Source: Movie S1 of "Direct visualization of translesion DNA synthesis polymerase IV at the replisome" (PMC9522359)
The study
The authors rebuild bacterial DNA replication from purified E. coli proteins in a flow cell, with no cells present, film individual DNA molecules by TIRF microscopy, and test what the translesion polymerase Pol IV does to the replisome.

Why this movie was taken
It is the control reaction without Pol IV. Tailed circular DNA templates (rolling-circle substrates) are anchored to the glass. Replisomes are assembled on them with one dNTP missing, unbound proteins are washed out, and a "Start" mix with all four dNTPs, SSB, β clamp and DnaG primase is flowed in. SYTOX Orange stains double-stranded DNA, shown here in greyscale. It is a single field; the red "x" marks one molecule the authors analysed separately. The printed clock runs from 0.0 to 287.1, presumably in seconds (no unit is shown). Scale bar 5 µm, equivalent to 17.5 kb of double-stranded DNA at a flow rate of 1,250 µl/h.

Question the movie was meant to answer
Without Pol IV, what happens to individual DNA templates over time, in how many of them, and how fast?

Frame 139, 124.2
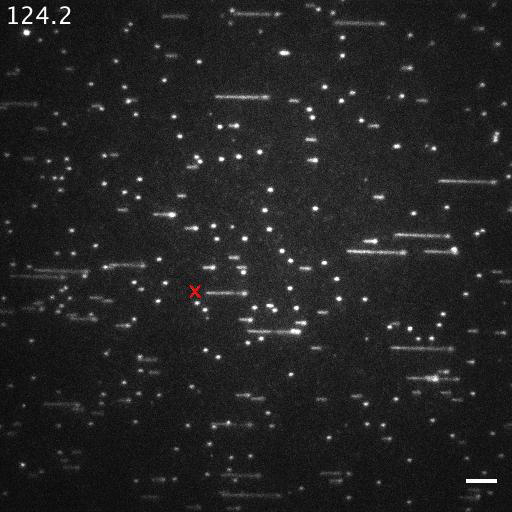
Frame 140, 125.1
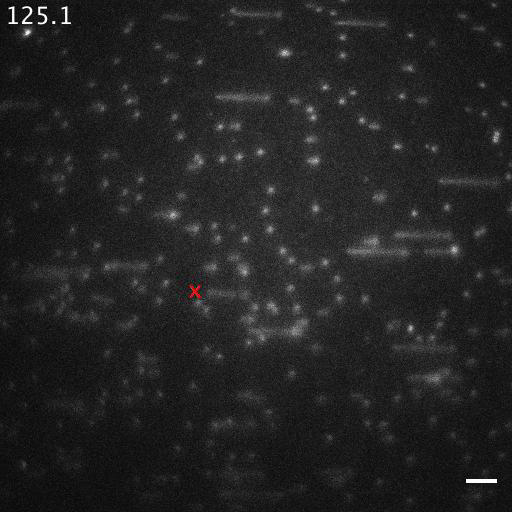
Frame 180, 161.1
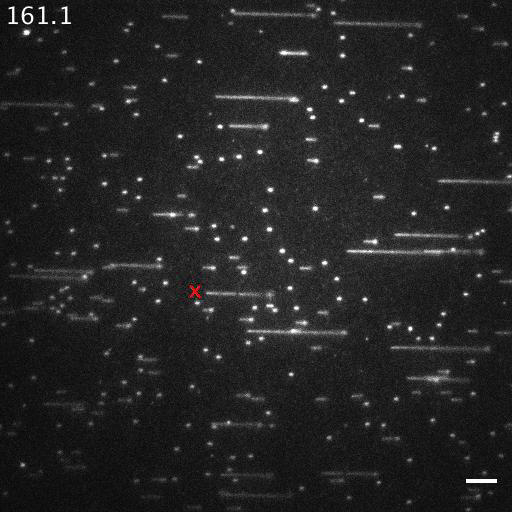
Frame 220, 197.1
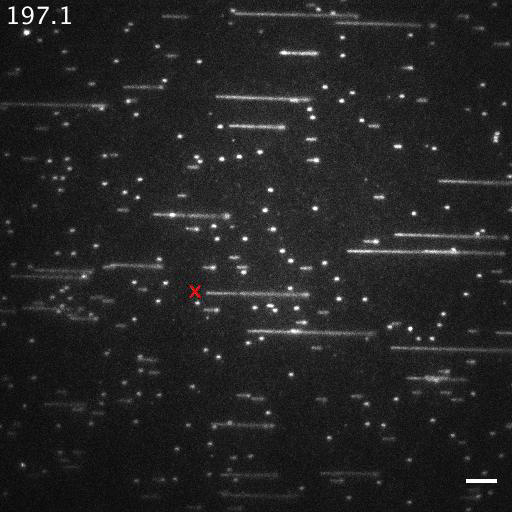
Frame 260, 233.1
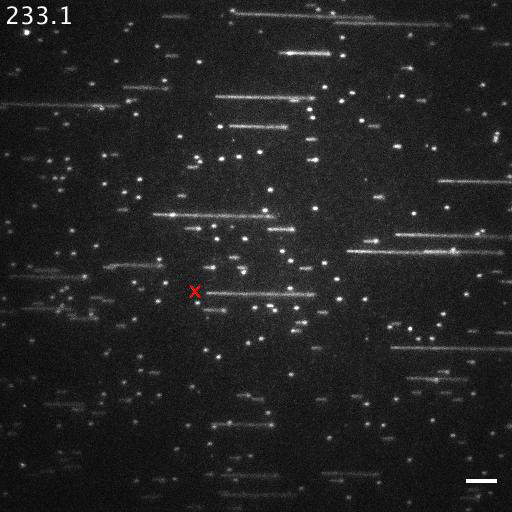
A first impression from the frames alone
Apparent accelerations overlap with gap filling, so some of the speed change may be DNA changing form. Seen: both molecules show their fastest tip advance (about 600 bp/s by the dsDNA conversion) in the window in which a dim gap in each tail stains, about 179-185 and about 198. Established: SSB-coated single strands are much shorter than duplex at low flow force. Inference: converting a gap to duplex would push the circle downstream without any leading-strand synthesis, and making a new gap would look like slowing. The 3.5 kb per µm conversion would then misreport rate whenever coupling between strands changes. It cannot explain the whole gain, because several µm are added and the gaps look short.

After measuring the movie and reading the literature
One fork speed-up came before gap filling
Of four fast growth runs in two DNA molecules, two happened while the dark gap in the tail was still open and so cannot be caused by that gap filling; the other two overlap slow filling, and whether filling contributed to them could not be tested.

What could not be tested comes first. Tracking a mark downstream of a filling gap, the decisive test of a push, failed because tail texture is dominated by fixed pattern. No label shows that dark stretches are single-stranded, and step fits in the upper molecule were unstable.

The reader proposed that two rolling-circle molecules seem to speed up because tail gaps convert to longer duplex. The gaps are real, drift is about 0.1 pixel, and brightness or focus changes lie outside the key windows.

I count four sustained fast runs and three filling events in two molecules. Two of four runs occur with the gap open. In the red-x molecule the tip advances at 846±35 bp/s in frames 179-200 with the gap at 0.45 of neighbouring stain. The gap fills around frame 206.4±0.8, when the tip moves at 345±219 bp/s. In the upper molecule burst 1 runs at 987±33 bp/s with its gap open. Filling of those gaps cannot cause those runs.

The other two runs, bursts 2 and 3 of the upper molecule, overlap broad filling events. Burst 2 is its fastest, about 1250 bp/s, and stain then rises 1.38 times as fast as length. That fits filling but does not show a push: stain should exceed length gain by about the dark gap length whatever the gap's nucleotide content. Nor does the dark gap's downstream edge decide it, because lagging synthesis fills from the fork side. In burst 3 there is no measurable speed-up near the fill midpoint.

Other measurements went against a simple story. The red-x tip jumps about 6 pixels at frames 218-223 with excess stain (ratio 2.18, noisy), possibly conversion near the tip. A red-x push of roughly 5-8 pixels remains allowed by the fit. The upper molecule's slow phase gains stain at only 0.42 of the tip rate, suggesting uncoupled strands, yet none of 11 molecules shows a significant link between trail stain and speed, and that measure had no positive control.

The source paper already reports bursts and pauses and uses a length calibration; the passages read do not discuss gap filling. The nearest opened paper reports gaps filled from solution or persisting without free polymerase. Graham 2017 could not be opened.

The modest residue is that 3 of 3 fills occurred 16-37 kb behind the tip in a reaction reportedly washed of unbound proteins; residual polymerase remains a simple explanation.

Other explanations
(1) Gap filling pushes the circle and makes the bursts. For: upper bursts 2 and 3 overlap filling; molecule y=309 fills at about frames 186-196 just before a rapid tip advance, but its tip crosses a bright neighbour, so not counted. Against: wrong order in red-x, open gap in upper burst 1, no measurable speed-up at the second gap. As the cause of all bursts under 5%; as a partial contributor to upper burst 2 about 40%, burst 3 about 20%.
(2) Slow phases are leading-strand-only synthesis making compact single strand. For: upper frames 151-186, stain rises at 0.42 of the tip rate (64 against 151 bp/s) as a dark zone opens; y=309's tip spot moves beyond a dark stretch. Against: 0 of 11 molecules show a significant trail-stain/speed correlation (pooled rho -0.06, p 0.38), and in red-x the trail is darker when fast (0.71) than slow (0.88), the opposite direction. No positive control for that measure. About 30%, upper molecule only.
(3) Acquisition artefact. Brightness/focus changes at frames 118-119, 140 and 292 lie outside the key windows; drift negligible. The red-x tip passes a bright neighbour at x about 290 within the fast run, though the speed is already 770-810 bp/s before it (frames 182-191). About 5%.
(4) Fixed background or neighbour mimicking a gap: excluded for the two molecules because the bands form and fill; true for the y=277 lookalike.

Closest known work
Nearest opened: PMC6486552 (Spenkelink 2019, passages), E. coli rolling-circle assay: gaps are quickly filled by polymerases from solution and not resolved with DNA stain, but persist and bind SSB when polymerase is pre-assembled and absent from solution. Left as new: the timing of individual stained-gap filling against tip speed, in 2 molecules.
PMC9522359 (source, passages): same bursts and pauses; no gap timing in what I read.
PMC8085672 (review, passages): describes the same SYTOX flow assay and stochastic, independent strand synthesis (Graham 2017), and ssDNA-to-dsDNA conversion changing tether length in tweezers.
PMC4041431 (passages): SSB-ssDNA bobbins; lagging events do not slow the E. coli replisome.
PMC4652220 (abstract only): SSB-ssDNA condensation.
Graham 2017 could not be opened and may already show such gaps, so newness is provisional.

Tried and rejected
Downstream texture correlation: fixed pattern, bootstrap spans several px, injected shifts not recovered reliably in the upper molecule or upstream control. Step fits in the upper molecule: 1.9±13 and 40±17 px at gap 1, 22±10 and 15±9 px at gap 2; large positive values would favour a push but change with the model and absorb the burst itself. y=277 gap: neighbour in the background rows. Trail stain against speed in 11 molecules: null, no positive control. y=425: stain at the gap only 0.84-0.90 then about 1.0, too shallow to time. Stain slopes in very short windows (201-204, 211-217) too noisy.

